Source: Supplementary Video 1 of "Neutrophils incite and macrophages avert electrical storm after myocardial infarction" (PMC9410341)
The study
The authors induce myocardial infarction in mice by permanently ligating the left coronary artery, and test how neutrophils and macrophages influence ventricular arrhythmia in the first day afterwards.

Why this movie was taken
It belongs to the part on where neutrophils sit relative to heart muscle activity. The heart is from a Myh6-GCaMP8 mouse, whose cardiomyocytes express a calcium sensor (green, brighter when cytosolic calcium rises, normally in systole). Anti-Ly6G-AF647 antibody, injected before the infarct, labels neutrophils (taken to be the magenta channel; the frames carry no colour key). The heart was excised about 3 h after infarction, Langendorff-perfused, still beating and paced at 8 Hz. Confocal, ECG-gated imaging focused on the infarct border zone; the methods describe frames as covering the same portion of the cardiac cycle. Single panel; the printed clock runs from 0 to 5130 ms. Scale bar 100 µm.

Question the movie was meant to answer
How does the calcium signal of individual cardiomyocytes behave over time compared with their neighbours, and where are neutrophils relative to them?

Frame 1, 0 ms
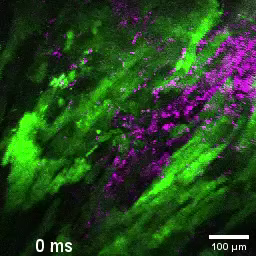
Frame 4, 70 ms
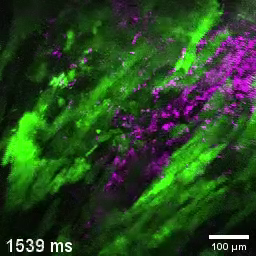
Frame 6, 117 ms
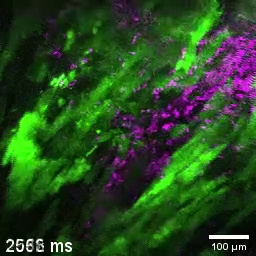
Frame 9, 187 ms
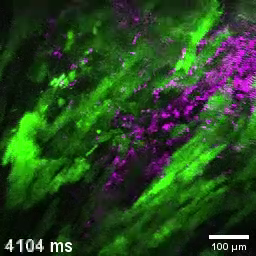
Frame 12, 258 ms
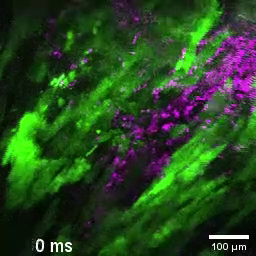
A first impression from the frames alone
A second, smaller site changes on a slower course and out of step with the patch. Seen: the spot is bright at 0 ms, fades over several seconds to its lowest level at about 4.1 to 4.6 s, and is bright again at 5130 ms as the patch goes dim. Its fade begins before the patch rises. Inference: the patch cannot have started the spot's early signal, so there may be two independent unstable cells, or two ends of one injured cell (together they span about 90 µm) handling calcium differently. Two anti-phased compartments inside one myocyte would be unusual. The spot looks whitish because Ly6G signal overlaps it, so a neutrophil may lie on or over it.

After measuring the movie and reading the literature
Second calcium spot near the unstable heart cell
In one mouse heart imaged three hours after an infarct, a spot about 20 µm wide beside a flickering heart-muscle cell also changes its calcium signal out of step with it, but only one switch-on of each was captured in eleven snapshots, so whether the two are linked, or even belong to one cell, cannot be told.

A mouse heart imaged three hours after coronary ligation contains one muscle cell whose calcium signal is out of step with its neighbours. The first reader noticed a second, smaller site beyond the end of that cell. What could not be tested comes first: the film is 11 images looped 20 times, from one heart, with one switch-on of each site. No membrane label shows where cells end, and no second infarct movie exists.

The site itself is real. Green signal in a spot 20 µm wide falls from 139 to about 82 grey levels over four seconds and jumps to 148 in the last image; the larger patch is bright from 3.6 to 4.6 s. The course survives in the eight frames that look like key frames, so compression is unlikely. Surrounding green changes little, and the local texture does not shift in any of those frames. Red and blue at the spot do follow green weakly, while a neighbouring neutrophil-rich area stays flat; a small shared component remains unexplained. The control heart shows nothing comparable in 200 frames.

The meaning is open. The reader argued that the spot fades before the patch rises, so the patch cannot have started it. That does not follow, because recording begins with the spot already fading. The one spot onset captured follows the one patch onset by three images. The patch's far edge brightens between them, as spreading release would. Against this, a stretch of about 5-10 µm between the sites never rises beyond noise, the two sites fade at different rates, and other sites in the field switch on at scattered times. A link and independence are about equally likely. Neutrophil label is dense here, but as dense over responding as over silent parts, so it gives no clue to cause.

Apparent speed is also insecure. Images were triggered about every fourth beat. A site cycling every 466 ms would look like the slow five-second course seen, close to the 131 waves per minute reported in chemically injured rat hearts (PMC9842683). Paced beats mis-sampled by the scan are unlikely, since most of the field is steady.

The paper reports the asynchronous cell, and its variability map shows a small bright lobe where the spot lies, without comment on timing. Asynchronous waves inside injured myocytes are known. What is left is one out-of-step lobe in one cell or pair: a new case of a known kind. A fast line scan with a membrane dye would settle it.

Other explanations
1. Two independently unstable myocytes (about 30%). For: silent stretch, different decays; saponin-induced agonal waves did not extend to neighbours (PMC9842683). Against: alignment, one ordered onset. Missing test: membrane label.
2. Stroboscopic sampling: the site is asynchronous but its slow course is apparent (about 40%, overlapping the others). Frames are ECG-triggered about every fourth beat (Fig. 2h). A 466 ms cycle sampled at 513 ms would look like a 5 s cycle (calculation): 129/min, near the 131/min of agonal waves. Missing test: fast line scan.
3. Ordinary 8 Hz beats with imperfect gating plus row-by-row scanning (about 8%). 513 ms is 4.1 paced beats, and the spot may be scanned up to 38 ms before the patch, so a false lag is conceivable. Against: most of the field is steady (median 8x8 range 4.6), gating is stated, decays differ.
4. Motion or focus (about 6%). Against: no local shift in 8 of 8 key frames, steady surrounds. Axial movement of the tip is not excluded.
5. Ly6G signal or a moving neutrophil (about 4%). For: red and blue follow green weakly. Against: the change is far larger in green; the neighbouring neutrophil box is flat.
6. Compression (about 2%). Against: inferred key frames show it.

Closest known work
Nearest: PMC9410341 (source; opened). Same cell and field, asynchronous hotspot reported. Left over: the out-of-step distal lobe.
PMC9842683 (opened by keyword): agonal calcium waves in saponin-treated perfused rat hearts. Same: asynchronous release within injured myocytes in situ, decay lengthening with injury. Differs: chemical injury, fast imaging, no neutrophils; waves stay within a cell. Cites Tanaka 2002 (cryo-injured border zone) and Kaneko 2000 (wave types in perfused heart); neither was opened, and they may already show this.
PMC4290493 (opened by keyword): calcium variation within and between adjacent myocytes of intact mouse heart; paced, no injury. It notes wave transmission between cells is low at baseline and raised in calcium overload.
PMC6062622 (opened by keyword): drug-induced waves in rat trabeculae, first asynchronous between adjacent cells, later synchronising; no infarct.
PMC5742703 (search abstract only): heterogeneous calcium release with T-tubule loss in failing rat ventricle.

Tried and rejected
Loops as repeats: rejected. Codec block as the cause: in averaged frames the spot nearly fills one 8x8 block, but it has irregular edges in the inferred key frames. Decay constant: exponential fit useless (tau 13 ± 11 s; rms 2.5 against 2.8 for a line). Drift and local shift: none. Neutrophil label marking the silent stretch: my earlier reading, withdrawn, since it is as high over the responding 100-110 µm. Tail-first order: withdrawn as evidence, no key frame at phase 6 and tail peak at phase 8. Searches found no match; a later neutrophil membrane-damage paper recalled from memory was not retrieved and is not used.

